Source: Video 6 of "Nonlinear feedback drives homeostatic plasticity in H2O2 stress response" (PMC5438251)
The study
The authors use microfluidics and live-cell imaging of budding yeast (S. cerevisiae) to apply controlled hydrogen peroxide patterns and follow how single cells respond. In one part they measure replicative lifespan, the number of divisions a mother cell makes, with and without hydrogen peroxide in the medium.

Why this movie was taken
It illustrates the replicative lifespan assay. Cells sit in narrow cavities of a PDMS device under constant medium flow, and the tracked mother cell is the one at the tip of the cavity. Single panel: phase contrast (grey) overlaid with fluorescence (green), which in the matching figure is Htb2-sfGFP, a histone used as nuclear marker to score divisions. The caption does not state genotype or whether peroxide is present, and does not explain the red outline drawn in some frames. Images in these experiments were taken every 10 min; the printed clock runs from 0 h 00 min to 52 h 40 min. Scale bar 5 µm.

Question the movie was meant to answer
How often does a single mother cell in the cavity divide, and how do its divisions, appearance and nuclear signal change, if at all, over the recording?

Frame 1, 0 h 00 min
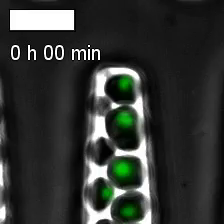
Budding yeast divide asymmetrically: a mother grows a bud, sends one copy of its chromosomes through the neck, and keeps most of the age-linked damage, so each mother makes a limited number of daughters before it slows and dies. That number is its replicative lifespan. Here the narrow cavity holds the mother at its closed tip, while growing descendants push each other toward the open end, where medium flow delivers nutrients and carries surplus cells away. Htb2-sfGFP, a histone H2B, is built into chromatin, so each nucleus is marked and each division should appear as one nucleus becoming two. Peroxide, if present, would test whether oxidative stress alters this count, but the condition is not given.

At the start, the tip cell is in interphase, probably G1: it has one compact, rounded nucleus and no clear bud. It is smaller than the cells in line below it, so it is probably young, with few divisions behind it. Those neighbours each carry a single nucleus too, and none is caught in anaphase. The small bodies without histone signal along the opposite wall are probably buds that have not yet received a nucleus, although out-of-focus cells would look similar. The packed file shows that the population has been proliferating.

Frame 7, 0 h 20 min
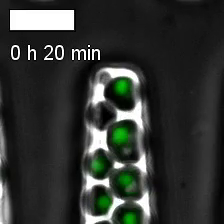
The tip mother has probably committed to a new cycle: a small pale body grows from a faint trace in the corner beside her into a distinct knob, as expected for an emerging bud. Her own nucleus stays single and compact, and she enlarges slightly. In budding yeast, bud emergence roughly coincides with the start of DNA replication, so she is probably leaving G1, though the attachment site is not resolved.

Further down, the third cell in line appears to divide within the first 10 min. Its large nucleus becomes smaller and dimmer and shifts away from the adjacent unlabelled body, which gains its own histone-marked nucleus. This supports the earlier reading of that body as a bud. The spindle has probably driven half the chromosomes through the neck, too fast for this sampling to catch.

The second cell keeps one large nucleus while the bud beside it, probably its own, swells without histone signal. This growth helps wedge the descendants away from the tip toward the outlet.

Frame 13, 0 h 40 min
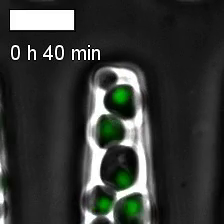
The second cell divides its chromosomes, probably completing anaphase between 30 and 40 min. At 30 min its histone-marked nucleus broadens at the bud-facing side and a faint signal appears in the bud next to their contact, fitting chromatin entering the neck. Ten minutes later the bud holds its own nucleus, dimmer and more diffuse, probably partly out of focus. The mother keeps a smaller one at her far end, where an elongating spindle would push it. This supports the earlier guess that the two were mother and bud. The pair also swings into line with the cavity, displacing the cells below toward the outlet.

The tip mother is still before anaphase. Her bud swells steadily to over half her width without histone signal, while she changes little in size and keeps one compact nucleus on the bud-facing side. Growth is probably now directed mainly into the bud. Because the bud occupies the closed end, it pushes her outward and could eventually take her place there.

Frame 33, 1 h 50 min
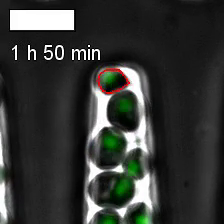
The bud at the closed end becomes a separate lineage: it receives its first nucleus between 50 and 70 min, while the nucleus of the cell that made it dims, as expected when anaphase halves the chromatin. The outline then follows this daughter, so the cell I called the tip mother is really the tracked cell's own mother, and counting probably starts from a newborn with no divisions behind it. The daughter enlarges and becomes angular, with one nucleus and no clear bud by 1 h 50 min. She is probably in G1, which in budding yeast is longer in small daughters because they must grow before Start.

The large mother below completes another cycle. Her new bud appears near 1 h 20 min, her nucleus brightens as histone accumulates, probably with replication, and by 1 h 50 min the bud has its own nucleus while hers is dimmer and stretched toward it. Her two anaphases lie roughly 60 to 80 min apart, showing cells here divide briskly whatever the condition.

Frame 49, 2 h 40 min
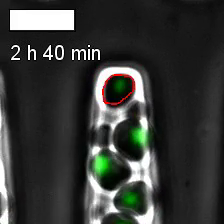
The tracked daughter spends this interval growing, as expected of a newborn that must reach the size threshold for Start. She fills out from a small angular cell to a larger, rounder one and keeps a single nucleus, so her first division is still to come, at least 90 min after she received her chromosomes. Her weaker histone signal at the end has no second nucleus to match it, so focus probably explains it better than anaphase. A small unlabelled body appears beside her by 2 h 30 min and darkens by 2 h 40 min. It could be her first bud, but it also touches her mother below, so its owner is unresolved.

That mother and the next cell down both gain brighter histone signal, consistent with new histone made during replication. A second unlabelled body, traceable from about 2 h 10 min, enlarges between them and is probably a bud of one. This growth pushes the column outward, while the small daughter further down also enlarges with one nucleus.

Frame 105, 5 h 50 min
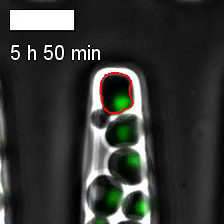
The tracked cell completes her first division and probably begins her second. Her histone signal strengthens by 3 h 50 min, fitting replication, as an unlabelled bud appears on her outlet-facing side. The bud swells and her nucleus moves toward that side; at 4 h 10 min the bud is still unlabelled, and by 4 h 20 min it holds a nucleus while her own signal has fallen to about half. The neighbour's nucleus does not fall over that step, arguing against it as the parent. First anaphase thus comes about 3 h 20 min after birth, consistent with a long first G1. By 5 h 50 min her nucleus is bright again and a new unlabelled bud sits at her other outlet-facing corner, probably hers. Budding toward the outlet lets daughters leave while she keeps the tip.

The body unresolved at 2 h 40 min has a nucleus by 3 h 00 min, while the old mother's bright nucleus dims and the tracked cell's does not, so it was probably the mother's bud. That younger sibling appears to divide by 5 h 20 min. The old mother is displaced toward the outlet.

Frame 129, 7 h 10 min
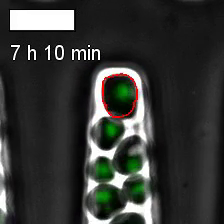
The tracked cell completes her second division. Her bud swells without histone signal until, at 6 h 30 min, her nucleus stretches toward it and faint chromatin signal appears just inside the bud, fitting anaphase through the neck. Ten minutes later the bud holds a compact nucleus, while hers is dimmer and back near her centre. This confirms that the bud was hers. About 2 h 15 min separate her first two anaphases, against about 3 h 20 min from birth to the first, as expected once a mother no longer has to grow to reach Start. She then enlarges slightly with one rounded nucleus, probably in G1. A tiny pale body beside her is too indistinct to call a bud.

The next cell, probably her first daughter, buds by 6 h 10 min. Its nucleus forms a bar pointing at the bud at 6 h 50 min, and the bud has its own nucleus by 7 h 10 min. The third cell also divides, on nearly the same schedule. Proliferation therefore remains brisk.

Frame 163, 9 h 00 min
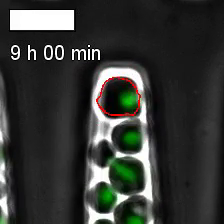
The tracked mother completes her third division. A bud appears at her outlet-facing corner by 7 h 30 min and swells without histone signal, while her nucleus brightens, fitting replication, and sits at the bud-facing end by 8 h 00 min. By 8 h 30 min the bud has its own nucleus, while hers is dimmer and pressed against the opposite side, as spindle elongation would place it. Her nucleus recentres within 10 min. This cycle took slightly under 2 h, so she shows no slowing. The tiny pale body noted at 7 h 10 min was not this bud, which formed on her other side.

The cell displaced below, probably her second daughter, enlarges and buds by about 8 h 40 min. At 9 h 00 min its chromatin forms a bar reaching the neck, which fits its first anaphase, probably about 2 h 20 min after birth. The first daughter divides around 8 h 30 min, roughly 90 min after its previous anaphase. The mother, with one nucleus and no clear new bud, keeps the tip.

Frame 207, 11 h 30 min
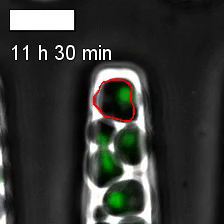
The tracked mother completes two more divisions, about five in all, and her cycles shorten to roughly 80 min, so ageing is not yet slowing her. A bud appears at her outlet-facing corner by 9 h 20 min. By 9 h 50 min it holds a compact nucleus while hers is much dimmer. Her histone signal recovers by 10 h 40 min, fitting replication, as her nucleus sits toward another bud at the same corner. By 11 h 10 min that bud is nucleated, while hers is dimmer and displaced toward the tip. In both cases the adjacent daughter keeps its bright nucleus, which favours the mother as parent. Repeated budding near this corner probably reflects reuse of cortical landmarks near old division sites.

The third daughter's chromatin elongates near 10 h 40 min, probably its first anaphase. The fourth daughter's now stretches through the neck, about 100 min after receiving its nucleus: a shorter newborn cycle than the mother's own.

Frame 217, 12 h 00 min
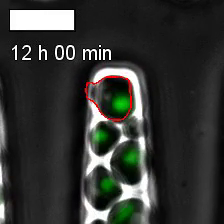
The tracked mother begins what is probably her sixth cycle, again without a long pause. By 11 h 50 min a small pale knob appears at her outlet-facing corner, and 10 min later it is a distinct body without histone signal. Her own nucleus stays single, brightens and moves toward it, fitting replication and nuclear positioning before anaphase. Her last daughter touches the bud too, so parentage is not certain, but the site matches her recent buds. If it is hers, budding resumes within about 40 min of her last division, implying a short G1. The pale extension on her other side stays unlabelled and may be a wall-edge effect rather than a second bud.

The fourth daughter completes its first division. By 11 h 50 min its stretched chromatin is two nuclei with a clear neck between them, and by 12 h 00 min the cells stand apart, so septum digestion has probably released the newborn. The mother's fifth daughter grows with one nucleus and wedges toward the gap. Further down, another cell's chromatin lengthens, perhaps entering anaphase.

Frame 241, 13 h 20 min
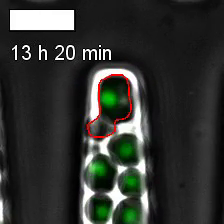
The tracked mother completes her sixth division and enters a seventh cycle, with no sign of slowing. By 12 h 10 min her nucleus lies against the outlet-facing bud, whose near edge gains faint histone signal, probably chromatin entering the neck. By 12 h 20 min the bud holds its own nucleus, while hers has moved toward the tip, and by 12 h 30 min hers is dimmer, confirming her as parent. This comes about 70 min after her fifth division, slightly faster than her preceding cycles. Her histone signal then recovers, fitting replication, and an unlabelled bud, faint at 13 h 10 min, is distinct at 13 h 20 min on the opposite outlet-facing corner, so she does not always reuse the same corner. The pale extension near the tip fades without receiving a nucleus, supporting a wall-edge effect.

Below, a larger descendant stretches its chromatin toward its bud at 12 h 50 min, and the two nuclei are separate by 13 h 10 min. Another small bud gains a nucleus meanwhile. The fifth daughter enlarges with one nucleus and may be starting its first bud.

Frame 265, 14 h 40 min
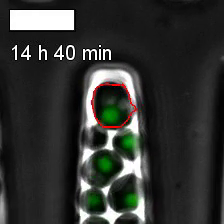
The tracked mother completes her seventh division and probably begins an eighth cycle, still at a young, fast pace. Her bud swells, with her nucleus close to it, by 13 h 30 min. By 13 h 50 min the bud holds a bright nucleus, while hers is dimmer and displaced to the other side, as spindle elongation would leave it. Roughly 80 min again separate her two latest anaphases. Her histone signal strengthens as her nucleus recentres along the outlet-facing end, and by 14 h 30 min a small unlabelled body appears at the same corner and enlarges. It is probably her next bud, though it also lies near the new daughter. She looks slightly broader, with paler interior patches that may be vacuole.

Two descendants divide almost in turn: chromatin bars reach the bud at 13 h 50 min in one and 14 h 00 min in the other, and separate nuclei follow within 10 min. The nearer newborn then moves apart from its mother, consistent with septum digestion.

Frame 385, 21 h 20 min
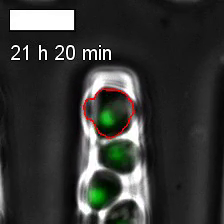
The tracked mother divides five more times and keeps most of her pace, reaching 12 divisions. The bud already present becomes nucleated by 14 h 50 min. Chromatin stretches into the next buds near 16 h 00 min and 19 h 10 min and forms a bar through the length of the mother at 20 h 30 min; at 17 h 50 min the bud at her outlet-facing corner gains signal as hers falls. After each event the daughter keeps its own nucleus, while the mother's signal drops to about half and then climbs again, as expected when anaphase halves the chromatin and replication restores histone. The anaphases are 70 to 85 min apart except the third cycle, at about 105 min. One longer cycle followed by two of 80 to 85 min argues for a passing delay rather than lasting decline.

She is slightly larger, as ageing mothers become in other work, and her paler interior, most distinct at 18 h 00 min, is probably vacuole. By 21 h 20 min she again has one bright nucleus. The protrusion outlined on the wall side gains no nucleus and is probably wall-edge contrast.

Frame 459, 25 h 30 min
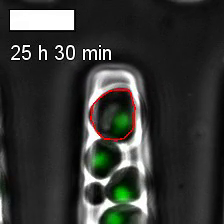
The tracked mother completes three more divisions, reaching 15. At 22 h 00 min, 23 h 20 min and 24 h 50 min she carries an unlabelled bud at the same outlet-facing corner, with her bright nucleus toward it. The first bud gains histone signal at 22 h 10 min, her chromatin forms a long bar at 23 h 50 min, and the third bud is nucleated by 25 h 30 min; each time her own nucleus then shifts toward the opposite wall or the tip, fitting anaphase through the neck. The three anaphases lie roughly 95 to 105 min apart, and the first came about 95 min after the one before it. These cycles are therefore slightly longer than her earlier ones of about 80 min, which could be an early effect of age or a passing variation. The repeated site supports reuse of cortical landmarks.

She now fills much of the cavity's width, and the pale interior patch beside her nucleus, probably vacuole, persists. Her daughters remain fertile: the second from this series carries a sizeable unlabelled bud by 25 h 30 min, and the older cell budding at 22 h 00 min appears divided by 23 h 20 min.

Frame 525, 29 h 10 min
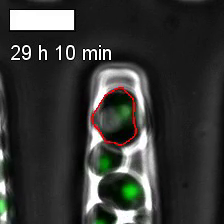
The tracked mother completes three more divisions without slowing, bringing her to 18. At 26 h 40 min her chromatin stretches toward a bud at the usual outlet-facing corner, and histone signal lies at the bud's near edge, fitting anaphase through the neck. The same arrangement recurs, more faintly, at 27 h 50 min. Between these views, by 27 h 20 min, she again has a broad single nucleus, the first daughter has moved away, and a small unlabelled body, probably the next bud, has appeared. By 29 h 10 min a third bud holds a compact nucleus, while hers is dim and displaced toward the opposite wall. These anaphases lie roughly 70 to 75 min apart, so the longer cycles just before were not the start of a lasting decline.

The pale interior patch, probably vacuole, looks larger and rounder at the end, while her nucleus regains a compact form between divisions. The daughters stay fertile: one's bud is nucleated by 26 h 00 min, and the next daughter's appears to be by 28 h 30 min.

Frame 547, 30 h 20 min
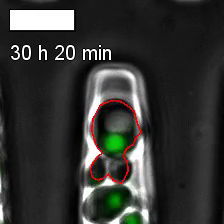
The mother's newest daughter dies soon after receiving its chromosomes, while the mother begins another cycle. At 29 h 20 min its histone signal is already more diffuse. Ten minutes later the cell has shrunk and turned granular, with only a faint crescent of signal, consistent with abrupt lysis and loss of nuclear integrity. A wall failure at mother-daughter separation could explain this, as could inherited damage or faulty chromosome segregation; in other work, daughters of old mothers can be less fit. The earlier statement that her daughters remain fertile therefore no longer holds for all of them.

The mother's nucleus brightens by 29 h 50 min, fitting replication, and moves to her outlet-facing end. A bud, probably hers, appears beside the dead daughter by 30 h 10 min and enlarges within 10 min, still unlabelled. Her outline wrongly includes the remains. With no new anaphase 70 min after the last, this cycle may be slightly slower. Below, the older daughter's nucleus dims by 29 h 30 min as an adjacent cell gains signal, possibly a division.

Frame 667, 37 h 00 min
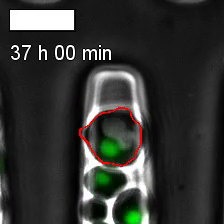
The mother keeps dividing at an almost youthful pace although she is replicatively old: five more divisions bring her to 23. Chromatin reaches a bud at 30 h 30 min, 31 h 50 min, 33 h 10 min, 34 h 40 min and 36 h 20 min. Each time the previously unlabelled bud holds a nucleus within about 10 min, her own signal falls to less than half, and it then climbs back before the next bud divides. The weak signal at several times between 32 h and 35 h is therefore her normal state after anaphase and not an arrest. The intervals run from about 80 to 100 min, the last being the longest, so any slowing is slight. After the first of these, her buds appear at the same outlet-facing corner, supporting continued reuse of cortical landmarks.

She becomes rounder and broader, and her probable vacuole enlarges, then looks lobed near 36 h, perhaps through fragmentation. Enlarged vacuoles accompany ageing in other work (PMC10464983). All five new daughters receive nuclei, so the earlier daughter's death did not end her lineage.

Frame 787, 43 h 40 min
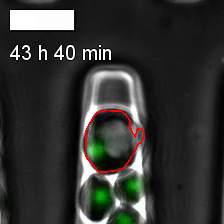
The mother is still cycling at roughly her old pace, completing five more divisions and reaching 28. Buds receive nuclei at 37 h 40 min, 39 h 00 min, 40 h 20 min, 42 h 00 min and 43 h 10 min. At 41 h 50 min her chromatin is stretched toward the bud, and by 42 h 00 min the daughter's nucleus lies at its far end, as spindle elongation would place it. The anaphases are about 75 to 90 min apart, so advanced age has not yet cost her cycle speed. Her histone signal dips after each one, least clearly at 39 h 00 min, and then recovers, fitting one round of replication per division. Bud position is less fixed than before: the first and last buds form at one outlet-facing corner and those between nearer the other. Some nearby nuclei come from daughters' own divisions, such as the small bud beside her that is nucleated at 39 h 50 min as its neighbour's nucleus dims.

Her probable vacuole alternates between compact and lobed, which suggests reversible fission and fusion, or rotation, rather than permanent fragmentation. It remains large, and she stays round and intact.

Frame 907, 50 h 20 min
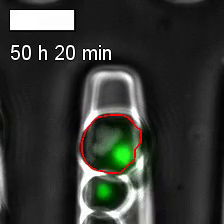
The mother completes four more divisions, reaching 32, and her nucleus then begins to change. Buds receive nuclei by 44 h 30 min, 46 h 00 min, 47 h 20 min and 49 h 00 min, about 75 to 100 min apart, so her cycle is somewhat uneven but not arrested. The granular, unlabelled body at 45 h 50 min is a living bud: it holds a compact nucleus ten minutes later. The shrivelled-looking body at 47 h 00 min is the next bud and is nucleated by 47 h 20 min.

The last of these divisions is unusually unequal. Her nucleus lies toward the closed tip at 49 h 10 min and is about twice the area of the daughter's, and her histone signal drops by only about a quarter instead of half. It then climbs past every earlier peak, to about 1.5 times the previous maximum by 50 h 20 min, as a new small body appears at her outlet-facing corner. In other work, nuclear histone fluorescence surges after mothers enter senescence (PMC9444243), so she is probably near that transition. Retained extra DNA such as rDNA circles, excess histone or unequal segregation could explain it; the marker cannot separate them. Her large vacuole keeps changing shape, and she remains intact.

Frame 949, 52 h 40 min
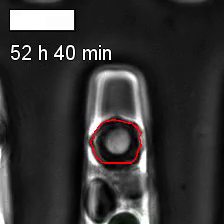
The mother completes one last, slow division and then dies, ending her replicative lifespan at about 33 divisions. Her histone signal keeps climbing, to nearly twice any peak before this cycle by 51 h 10 min, as her nucleus swells. Chromatin signal appears at the bud's near edge at 51 h 30 min; by 51 h 50 min the bud holds a compact nucleus, while hers lies stretched toward the tip. This anaphase comes about 2 h 45 min after the previous one, against a usual 80 min, so she slows only in the final cycle. Slowing together with a histone surge fits entry into senescence as described in other work (PMC9444243). Her nucleus stays about 1.7 times the daughter's area, fitting asymmetric retention of nuclear material such as rDNA circles, though histone signal cannot identify it.

By 52 h 00 min, within one 10 min step, her outlined area has shrunk by about a third, leaving a dark rim around a round pale core, perhaps the vacuole remnant. Granular material replaces the newborn. Both lose histone signal, but so does the neighbouring daughter, so death rests mainly on this abrupt collapse. Lysis across a still-open neck could explain both, though the neck is unresolved. She remains nearly unchanged to the end. Without the peroxide condition, ageing and oxidative damage cannot be separated.

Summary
A budding yeast mother retains most age-linked damage and makes a limited number of daughters. The cavity holds her near its closed end while growth pushes daughters toward the flow, and Htb2-sfGFP shows each chromosome segregation. The tracked cell is herself a daughter, receiving her nucleus near 1 h. She grows for about 3 h 20 min before her first anaphase (by 4 h 20 min), then divides near 6 h 30 min and 8 h 15 min. From there to 49 h she divides every 70 to 105 min, typically about 80 min, reaching 18 divisions by 29 h 10 min and 32 by 49 h. She enlarges, and a pale compartment, probably vacuole, becomes prominent. One daughter dies by 29 h 30 min while she keeps cycling. In her last cycle her histone signal rises to nearly twice any earlier peak and anaphase is delayed to about 51 h 30 min. By 52 h 00 min she and her newborn have collapsed, and she remains a dark rim around a pale core.

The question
Largely answered. The mother makes about 33 divisions. In almost every one an unlabelled bud gains a nucleus while her own signal falls to roughly half, then recovers; examples are the buds nucleated by 4 h 20 min, 20 h 40 min, 34 h 40 min and 49 h 00 min. Her pace hardly changes with age: short runs of 95 to 105 min cycles, such as around 21 to 25 h, are followed by 70 to 75 min ones. Only the last cycle, about 2 h 45 min, is clearly slow. Her outlined area grows roughly 2.5-fold or more after her first division. Her final loss of histone signal is shared with a neighbouring cell, so her death rests mainly on her abrupt shrinkage and nearly unchanging phase appearance. The peroxide effect cannot be judged.

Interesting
First, one daughter dies long before its mother, and the last appears to die with her. This could mean inherited damage, missegregation or wall failure at separation. I am fairly sure of the 29 h 30 min death, less of the last, and unsure of cause. Viability dye, a septum marker and many lineages would test it.

Second, the mother's cycle shortens from about 2 h 15 min to 80 min over her first five divisions. She may be gaining size and shortening G1, or adapting to the device. The timing is well supported in this one cell. Whi5 imaging with size measurements, with and without prior device acclimation, would separate these.

Third, her histone signal surges just before death, after an anaphase near 49 h that leaves her with about twice the daughter's nuclear area. In other work such a surge follows entry into senescence (PMC9444243), and rDNA circles, which mothers retain, are one proposed cause; other work finds senescence without them (PMC10464983). Here the slow phase is a single cycle, so she dies very soon after the change. I am sure of the surge and unsure of its meaning. Z-stacks with labelled rDNA, and fob1 mutants, which form fewer circles, would test it.

